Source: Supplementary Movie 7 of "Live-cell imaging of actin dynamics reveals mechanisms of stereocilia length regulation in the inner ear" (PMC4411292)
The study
The authors culture utricles (inner-ear balance organs) from neonatal C57Bl6/J mice (postnatal day 2-5), transfect hair cells by gene gun with fluorescently tagged beta-actin, and follow actin in the stereocilia, the actin-filled protrusions of the hair bundle, by live imaging.

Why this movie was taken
It follows one marked population of actin in a single living hair cell expressing dendra2-beta-actin. Dendra2 is green until 405 nm light irreversibly turns it red. The distal tips of chosen stereocilia were targeted; actin in the cuticular plate (the actin-rich plate under the bundle) was also converted. Layout: top left, red converted actin (grey); bottom left, green non-converted actin (grey); top right, merge (red and green); bottom right, text only. Spinning-disk z-stacks were taken every 30 min for 24 h in these experiments; the movie has 40 frames, with no clock or scale bar. Whether its first frame is just after conversion is not stated.

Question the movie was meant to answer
Where are the converted and non-converted actin in the stereocilia over time, relative to the tips and the cell surface?

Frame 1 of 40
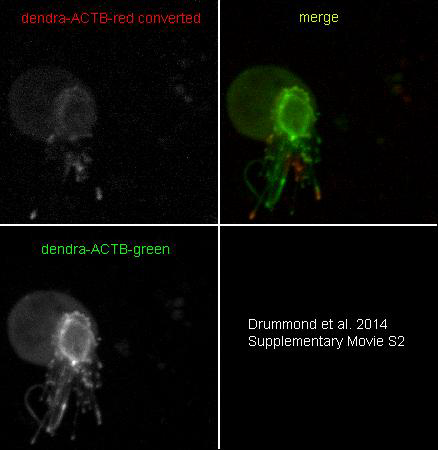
This is a single utricular hair cell, a balance sensor whose stereocilia pivot when the overlying otolithic membrane shifts and so gate the mechanotransduction channels near their tips. Other work shows that each stereocilium is built on parallel, crosslinked actin filaments, with their fast-growing barbed ends at the tip and a rootlet anchored in the cuticular plate. The cell must keep these protrusions at set lengths, and the experiment asks how. If the core treadmills, converted actin should travel from tip to base as new subunits join above it. If the core is stable, the mark should hold its place, and if only the tip exchanges, the mark should fade there as non-converted actin replaces it.

Here dendra2-actin fills the rounded soma faintly and is concentrated around the rim of the apical surface and along the splayed stereocilia. Converted actin caps two long stereocilia, while their shafts carry mainly non-converted actin, so the mark has a sharp starting position. Another converted cluster lies closer to the cell surface, probably the tips of shorter stereocilia. The tips retain some non-converted actin, so conversion was incomplete. The weak converted signal in the soma and apex may be a diffusible pool, from the converted cuticular plate, that could be reused for new assembly.

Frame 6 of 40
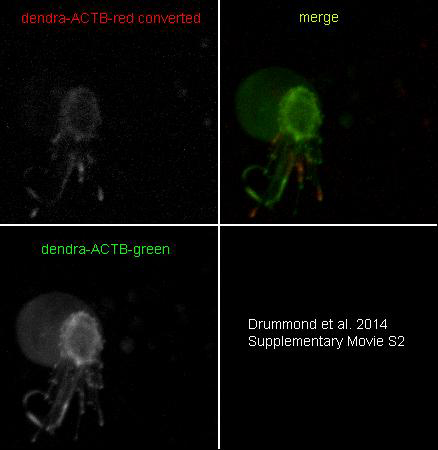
The converted actin capping the two long stereocilia stays at their distal ends, showing no visible shift toward the cell surface, while the converted signal in the soma fades, mostly by frame 4. The caps behave like actin held in filaments, the soma signal like a mobile pool. Because the caps survive the same imaging, bleaching alone is unlikely to explain the soma's loss; the converted monomers have probably been incorporated elsewhere, diluted or degraded. This is still a weak test of treadmilling: at 30 min per frame it spans about 2.5 h, and the slow flux proposed earlier for stereocilia would move the mark very little.

From frame 4, faint converted actin also appears along a long shaft and in the curled process, whose distal part brightens strongly with non-converted actin. That process may be assembling filaments from a mixed pool, though bending or bundling could also concentrate signal. The converted cluster among the shorter stereocilia now looks more rod-like, probably because they have realigned.

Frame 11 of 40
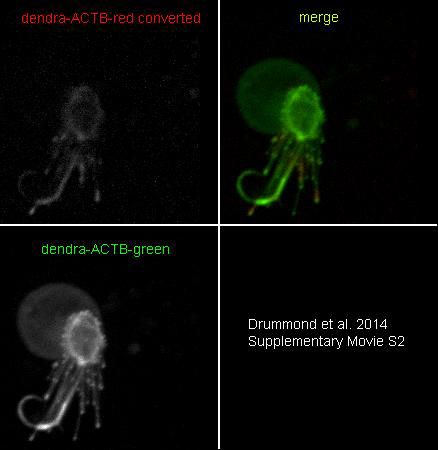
The stereocilia still hold their marked actin. After about 5 h the converted band in the stereocilium farthest from the curled process keeps its distance from the cell surface, as does the rod-like cluster among the shorter ones. The other capped stereocilium has swung with its neighbours, and its mark looks slightly nearer the surface in projection, so it is a weaker ruler. A short end rich in non-converted actin now lies just beyond the first band, and the tip has advanced by roughly 5% of the stereocilium's length. This suggests fresh subunits entering at the barbed ends, though it is near the resolution limit.

Non-converted actin rises in the long shaft and the curled process, which now join into one smooth arc. The bright stretch I called distal has moved along the curl to the bend, so it is probably an overlap or a shifting actin-rich segment. The converted signal rises along the long shaft too, and bleed-through cannot explain it alone, because the converted share there is much higher than in the soma or the apical surface. Converted actin has either been recycled into this process or moved into view within it. A faint, thin process also begins to project from the bend.

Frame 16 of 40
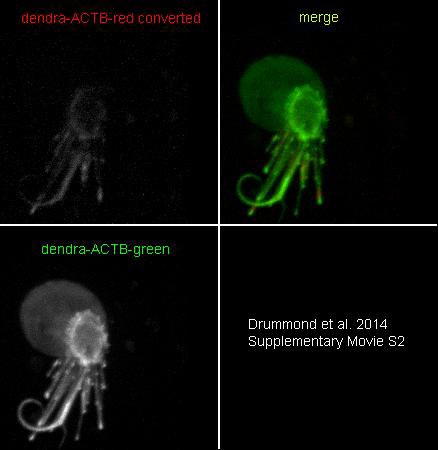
The marked filaments stay in place about 7.5 h into the sequence, while the evidence for assembly at the extreme tip grows. In the long stereocilium farthest from the curled process, the converted band keeps its distance from the cell surface, but a tip rich in non-converted actin now sits clearly beyond it, about 7% of the starting length further out. New subunits are probably adding to the marked actin at the barbed ends. Treadmilling of the whole core should have carried the band toward the base, and no such shift is visible, though a very slow flow is not excluded. The rod-like mark among the shorter stereocilia also holds its position.

Converted actin fades from the apical surface while non-converted actin rises there. The band has barely dimmed under the same light, so this is faster exchange in or near the cuticular plate rather than bleaching. Non-converted actin also climbs steadily along many shafts.

A straight stereocilium ending in a converted cap now separates from the curled arc, and the bright bend weakens in both channels, which favours overlap as the source of its brightness. The thin process at the bend lengthens from a stub past the edge of the field within about 2.5 h. It could be a growing protrusion, or an existing one filling with labelled actin.

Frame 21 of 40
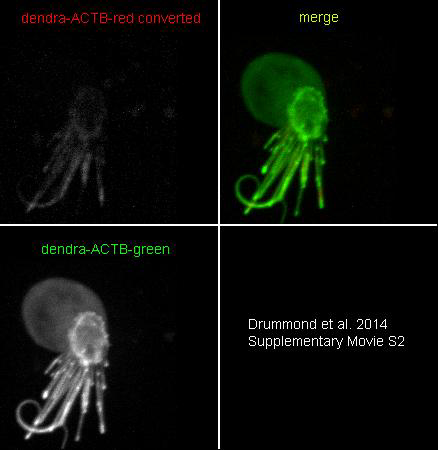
The cell is lengthening at least one stereocilium from its tip while the older core below stays put. By about 10 h the tip of the stereocilium farthest from the curled process has advanced by roughly 13% of its starting length beyond the cell surface, yet the converted band beneath it has not moved. Bundle tilt would have stretched both distances together, so this is probably new assembly at the barbed ends. Earlier work proposed that the whole core renews in roughly two days, which would by now have carried the mark about a fifth of the way down. The rod-like mark among the shorter stereocilia also stays where it was.

Converted actin does not fade evenly. The distal band keeps its brightness, while the apical surface has lost most of its converted signal, so the cuticular plate turns over far faster than the stereocilium core and bleaching cannot account for the difference.

Non-converted actin has risen strongly in many straight shafts, with much less change in the soma. In other hair cells, newly expressed actin is added around the outside of an existing core (PMC12215623), which could load the shafts without moving the mark. The curled arc slowly loses converted signal while staying bright with non-converted actin.

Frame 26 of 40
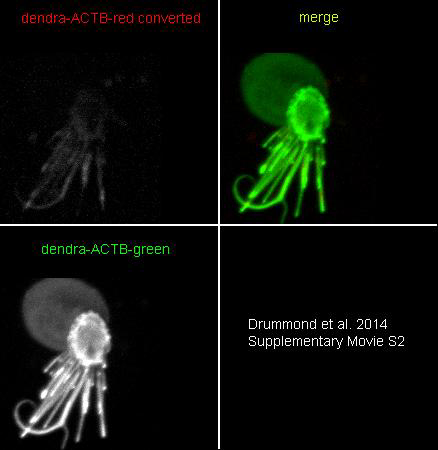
The stereocilium farthest from the curled process keeps growing at its tip at about 12.5 h. It now reaches about 20% farther from the cell surface than at the start, and the added end is built mainly from non-converted actin. The converted band below it has not moved, although renewal of the whole core in two days should have carried it about a quarter of the way down. Growth beyond a fixed mark fits addition at the barbed ends rather than treadmilling or tilt. The band only looks fainter in the merge because non-converted actin is rising around it; its own converted signal is unchanged. The thin process beyond the rod-like mark, present since the first frame, does not advance, so not every tip is elongating.

Many shafts and the apical surface continue to fill with non-converted actin. A sharp step at frame 24 brightens the soma as well as the apex, so that step is probably a change in imaging, but the rise before and after it is gradual and strongest in the bundle. Continued supply of labelled actin to the bundle is the likelier cause. At the apical surface the remaining converted signal now merely follows the non-converted signal, as expected if its converted actin has been almost wholly exchanged.

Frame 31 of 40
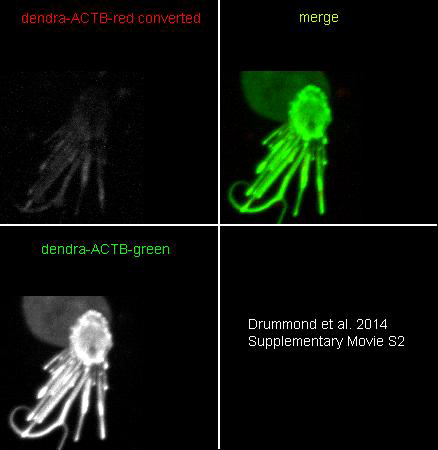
The long stereocilia still retain their marked cores at about 15 h, when renewal of the whole core in two days should have carried the mark almost a third of the way to the cell surface. In the stereocilium farthest from the curled process, the converted band lies within about 5% of its starting distance from the surface. The non-converted end beyond it has extended a little more, to about 22% above the starting length, so growth continues slowly at the tip. A shorter neighbour lying against it also seems to be creeping outward. The rod-like mark stays fixed.

The straight stereocilia beside the curled arc now lie closer together and look brighter with non-converted actin, probably both because they overlap and because they are still filling. Their weak converted signal follows the same shafts, so bleed-through may account for much of it this late.

Dark patches in the soma are probably organelles excluding actin. A small actin-poor spot in the apical surface near the bundle stands out more as the surrounding plate brightens. It could be the fonticulus, the actin-free gap described on the kinocilium side of the cuticular plate in cochlear hair cells (PMC13072209), but no marker confirms this.

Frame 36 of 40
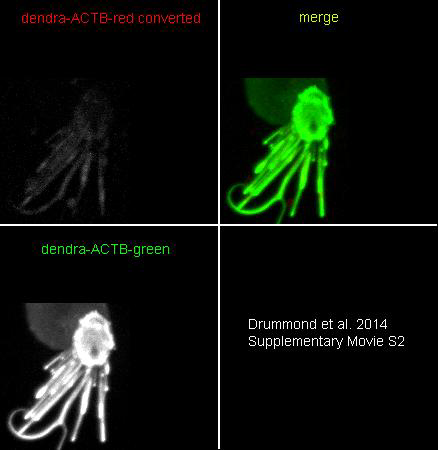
The stereocilium farthest from the curled process has continued to lengthen at about 17.5 h and now stands roughly 27% longer than at the start. Its converted band keeps nearly its original distance from the cell surface, when renewal of the whole core in two days should have carried it more than a third of the way down. The mark is still well above background and is only swamped in the merge by the non-converted actin around it. A stable core with assembly confined to the tip remains the best fit. A shorter neighbour has also advanced and now ends beside the band, so more than one stereocilium may be growing.

The curled process keeps its smooth loop, and a straight stereocilium crosses it with converted actin still near its distal end. They are therefore probably separate, overlapping protrusions, and the loop seems more flexible, perhaps with a thinner actin core. A converted-channel spot beside the bundle lacks matching non-converted signal and shifts independently, so it is unlikely to be actin released from the cores. The actin-poor apical spot deepens relative to the filling plate, so it is probably a real structural gap.

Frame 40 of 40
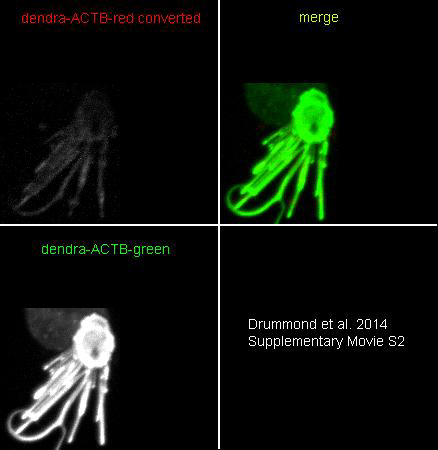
The cell ends the sequence, at about 19.5 h, with one long stereocilium some 30% longer than at the start and its marked actin still in its original place. The added length lies entirely beyond the converted band and is built mainly from non-converted actin, so assembly at the barbed ends has extended this stereocilium while the older core stayed still. Renewal of the whole core in two days should have carried the mark about two-fifths of the way to the cell surface, and it has moved no more than about 5%. The second, shorter shaft now splaying away beside it ends near the band, but it does not explain the longer end, because the taller stereocilium carried the band right at its tip when the sequence began.

Much of the converted signal elsewhere now follows the non-converted shafts and is probably bleed-through, whereas the band and the rod-like mark remain distinct. The apical surface has no converted signal beyond that level, which sets a fast-exchanging cuticular plate against a stable core.

The soma dims and shows small puncta by the last frames while the apical actin and bundle stay bright. Actin may be shifting from the cell body into the bundle, or the focus may have changed, or the cell may be stressed; the movie cannot separate these.

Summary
Hair-cell stereocilia must reach and hold set lengths, and this cell's marked actin behaves as part of a stable core that is extended at the tip. At frame 1, converted actin caps two long stereocilia and forms a cluster among shorter ones, with more in the soma and apical surface. By about 2.5 h the soma's converted signal has largely faded, and by about 12 h the apical surface has lost nearly all of its own, while the distal marks persist. In the stereocilium farthest from the curled process, the converted band stays at its original distance from the cell surface for the whole sequence, and a non-converted end grows beyond it, slowly at first and steadily from about 7.5 h, adding about 30% to the length by 19.5 h. Non-converted actin also rises several-fold along the shafts and at the apex, with steps at frames 11 and 24 that are probably imaging changes. A thin process projects from the bend of the curled process and runs past the field by frame 16. The soma dims late. Times assume 30 min per frame, counted from frame 1.

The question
The movie answers this well for one stereocilium. Converted actin stays within about 5% of its starting distance from the cell surface over 19.5 h, whereas whole-core treadmilling in two days predicts a shift of about two-fifths of the length. The rod-like mark among the shorter stereocilia is also fixed from about frame 5. The other long stereocilium swings as the bundle splays, and its mark ends about 9% nearer the surface in projection, so it is a weaker test, but still far short of the prediction. Non-converted actin forms the new end beyond the band. Because the band starts at the tip and does not move as the tip advances, tilt or a longer neighbour cannot easily explain the gap. The tip beyond the rod-like mark does not advance, so elongation is not uniform. This agrees with other work that limits actin turnover in stereocilia mostly to a dynamic zone at the tips (PMC10259482). Incomplete conversion, an unknown conversion time, late bleed-through and a single cell limit the answer.

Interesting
Non-converted actin fills whole shafts while the marked core stays still. Newly expressed actin may be added around the core, as reported in cochlear stereocilia (PMC12215623), and overexpression could itself drive the filling and the tip growth. Confidence is high for the rise, low for its location. Super-resolution cross-sections of shafts, and length measurements at low expression, could test this.

One process stays curled while its neighbours are straight, forms a smooth loop by frame 11, and carries a thin outgrowth at its bend. It held converted actin at a higher share than the soma or apex at about 5 h, so bleed-through alone does not explain it. It may be a damaged or poorly crosslinked stereocilium, or another protrusion. I am confident about the shape, not the cause. Correlative electron microscopy and crosslinker staining (espin, plastin-1, fascin-2) could test this.

An actin-poor spot in the apical surface near the bundle is visible by about frame 21 and deepens relative to the plate until the end. It could be the fonticulus, where the kinocilium's basal body sits, and would then reveal the cell's polarity. Confidence is high that it is a real gap, lower for its identity. Staining for acetylated tubulin and a centriole marker would test it.

